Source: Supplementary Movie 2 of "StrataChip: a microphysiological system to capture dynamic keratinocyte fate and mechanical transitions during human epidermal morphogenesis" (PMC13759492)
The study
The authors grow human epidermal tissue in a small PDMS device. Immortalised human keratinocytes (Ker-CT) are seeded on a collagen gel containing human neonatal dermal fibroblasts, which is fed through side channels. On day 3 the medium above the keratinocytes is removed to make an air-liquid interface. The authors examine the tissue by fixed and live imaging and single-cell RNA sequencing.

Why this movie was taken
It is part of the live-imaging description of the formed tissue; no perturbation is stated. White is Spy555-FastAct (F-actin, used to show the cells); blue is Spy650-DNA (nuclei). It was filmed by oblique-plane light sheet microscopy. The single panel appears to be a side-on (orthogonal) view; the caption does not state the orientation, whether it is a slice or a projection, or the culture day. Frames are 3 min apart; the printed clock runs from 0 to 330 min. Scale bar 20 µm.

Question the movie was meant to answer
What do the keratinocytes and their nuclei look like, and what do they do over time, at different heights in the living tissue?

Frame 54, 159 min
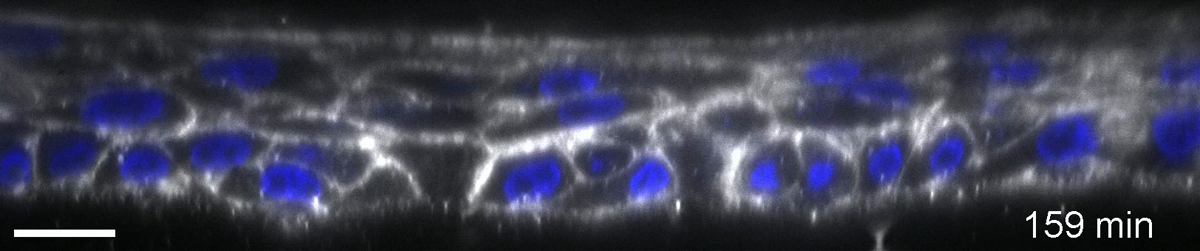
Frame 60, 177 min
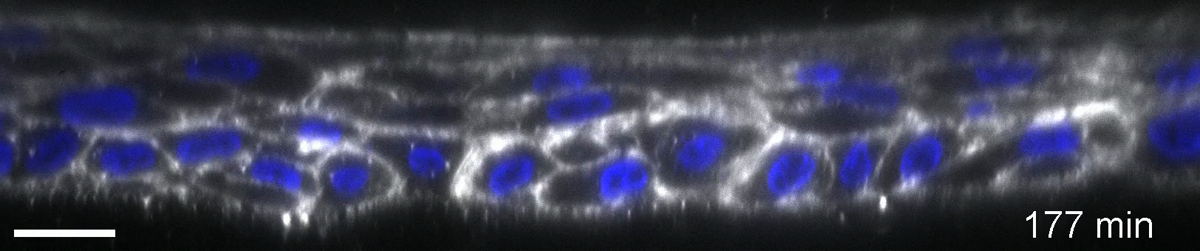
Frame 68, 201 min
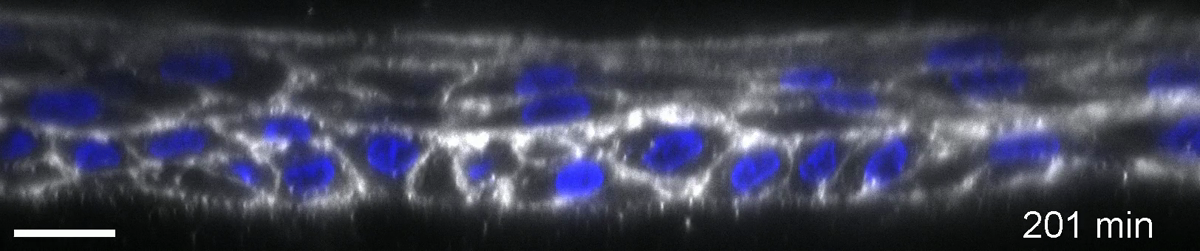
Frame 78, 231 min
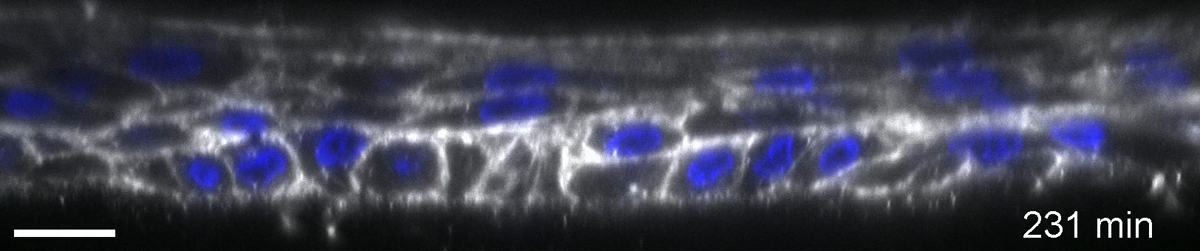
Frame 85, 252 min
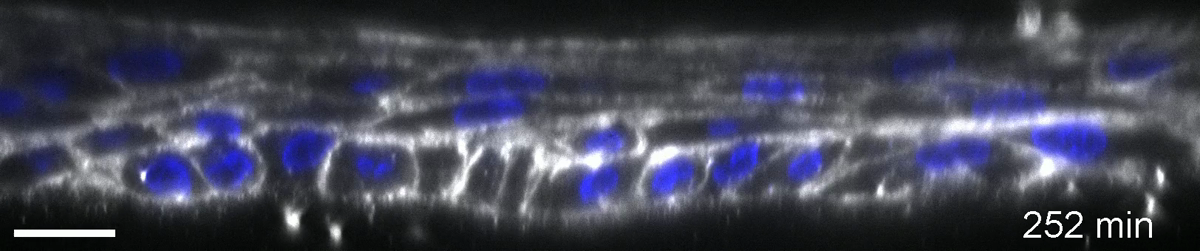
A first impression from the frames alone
Probable delamination in which the base closes and retracts but the nucleus hardly rises. The cell narrows its foot on the matrix (177-201 min), its base closes at 204-207 min, and its underside lies several micrometres above the matrix by 231 min while a neighbour fills the space and later shows its nucleus there. Small F-actin-bright puncta at the nuclear margin keep their positions relative to the nucleus from about 216 to 234 min, which the notes do not use. They act as internal landmarks, suggesting that the same cell and nearly the same plane are in view, and so weaken the sloping-border alternative. The order (foot constriction first, nuclear height almost unchanged) would make delamination a basal detachment event more than nuclear ascent. This is one case, and a foot outside the section cannot be excluded.

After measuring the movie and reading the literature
Skin cell probably lets go before nucleus rises
In living lab-grown human epidermis, one bottom-layer cell appears to pinch off its foot on the matrix while its nucleus stays at about the same height and rises a few micrometres afterwards, but the optical section was sliding through the cell, so detachment is probable and not proven, and the paper already reports this kind of event.

The decisive test, looking in adjacent planes for a remaining foot, cannot be run: the movie gives one section. What follows rests on one cell.

A basal keratinocyte can enter upper layers by dividing or by letting go of the matrix and moving up whole. The first reader proposed the second, with detachment first and a nucleus that hardly rises.

The sequence in the section is real. Between 171 and 204 min the foot narrows from about 16 to 6.5 µm, fills with F-actin and closes at 204-207 min. The underside then moves from about 3-4 to 9-11 µm above the matrix edge, and another cell occupies the space. The nuclear centre stays near 12-13 µm during closure and reaches about 16 µm by 243-252 min. So 'hardly rises' holds for closure, not for the whole event. The size of the rise is uncertain: an image jump and a lower-lying matrix contribute, and the raw nuclear row moves only 2 µm.

The constant-plane argument fails. The nuclear section grows from nothing, peaks at 201 min, nearly vanishes by 264 min and grows again. The profile changes abruptly between frames 71 and 72 while two neighbours change less, and the stable puncta are seen only after this. Another cell appears to gain a foot as it enters the section. In Movie 6 several cells keep narrow feet for up to an hour, so narrowing alone does not show departure.

Two observations favour true detachment. Closure came when the nuclear section was largest and changing least. The nucleus later returned, to the last frame at 330 min, with its lower edge still at least 10 µm above the matrix edge, although it came down about 2 µm and from the exit side only. I put delamination at 55-60% and a sloping or eccentric foot at about 35%.

The source paper reports one delamination with progressive loss of matrix attachment. In its Movie 3 the foot closes with bright F-actin under an already high nucleus; the nucleus rises about 2 µm during closure and little afterwards. Thus foot closure repeats, but the order 'closure, then rise' is 1 of 2 events. Mouse embryonic epidermis shows 30-60 min delamination with a narrow basal process.

This is a probable further example of a known event. What drives exit is untested.

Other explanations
1. Section sweep past the wall of an eccentric foot, with the cell still attached out of plane: about 35%. For: nuclear area cycle and abrupt profile change; leftward drift of the basal layer, about 3-4.5 px per frame until about 270 min; the in-movie control, 1 cell at frames 103-111, underside 5.3 to 2.4 µm near its left border and 9.3 to 3.6 µm further right as nuclear area goes 0 to 1859 px (real spreading not excluded). Against: closure near the nuclear equator; no foot on return.

2. A cell with a persistent narrow foot or a high nucleus that has not left the basal layer. Overlaps with rival 1; Movie 6 shows lasting narrow feet.

3. Different cells linked in one track: about 5% for frames 56-83, higher for 86-99.

4. Image jump at frames 77-78 (mean difference 13.1 against about 9-10): after closure, so it can inflate the rise but not create the closure.

5. Division: no mitotic figure seen in the frames inspected, 57-99.

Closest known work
PMC13120672 (King et al. 2026, opened in passages): nearest outside the source. Live planar-sagittal imaging of mouse embryonic epidermis; delamination over 30-60 min with 'a narrow basal process', consistent with progressive loss of basement-membrane adhesion. Same: narrowing foot and time scale. Differs: mouse embryo; no nuclear height series in the passages read.

PMC13759492 (source, opened): same tissue and event type in Movies 3-5; nuclear timing not stated.

PMC8163813 (Damen et al. 2021, opened): 46 delaminating cells in mouse skin-roll explants with a nuclear reporter; ITGA6-positive, K10-negative cells also seen in an apparent second layer. Differs: foot not visible; also a caution that height alone does not show exit.

PMC5849617 (Nekrasova et al. 2018, opened in passages): Dsg1, Tctex-1 and cortactin actin remodelling promotes keratinocyte delamination; no foot/nucleus timing found.

Left as new: only the nuclear height series beside foot closure, in one cell.

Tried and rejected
Puncta as plane landmarks for closure: rejected. Automatic 'first actin peak' unreliable at frames 56-59 and 72. Automatic residence times contain fragments and merges, so their median is not used. First Movie 3 void measurement caught background before 25 min; repeated with a tighter window. Matrix peak row was noisy; nine edge settings compared instead. My first draft said Movie 3 shows much the same order; checking its heights, the timing of the rise differs, so that claim is withdrawn.

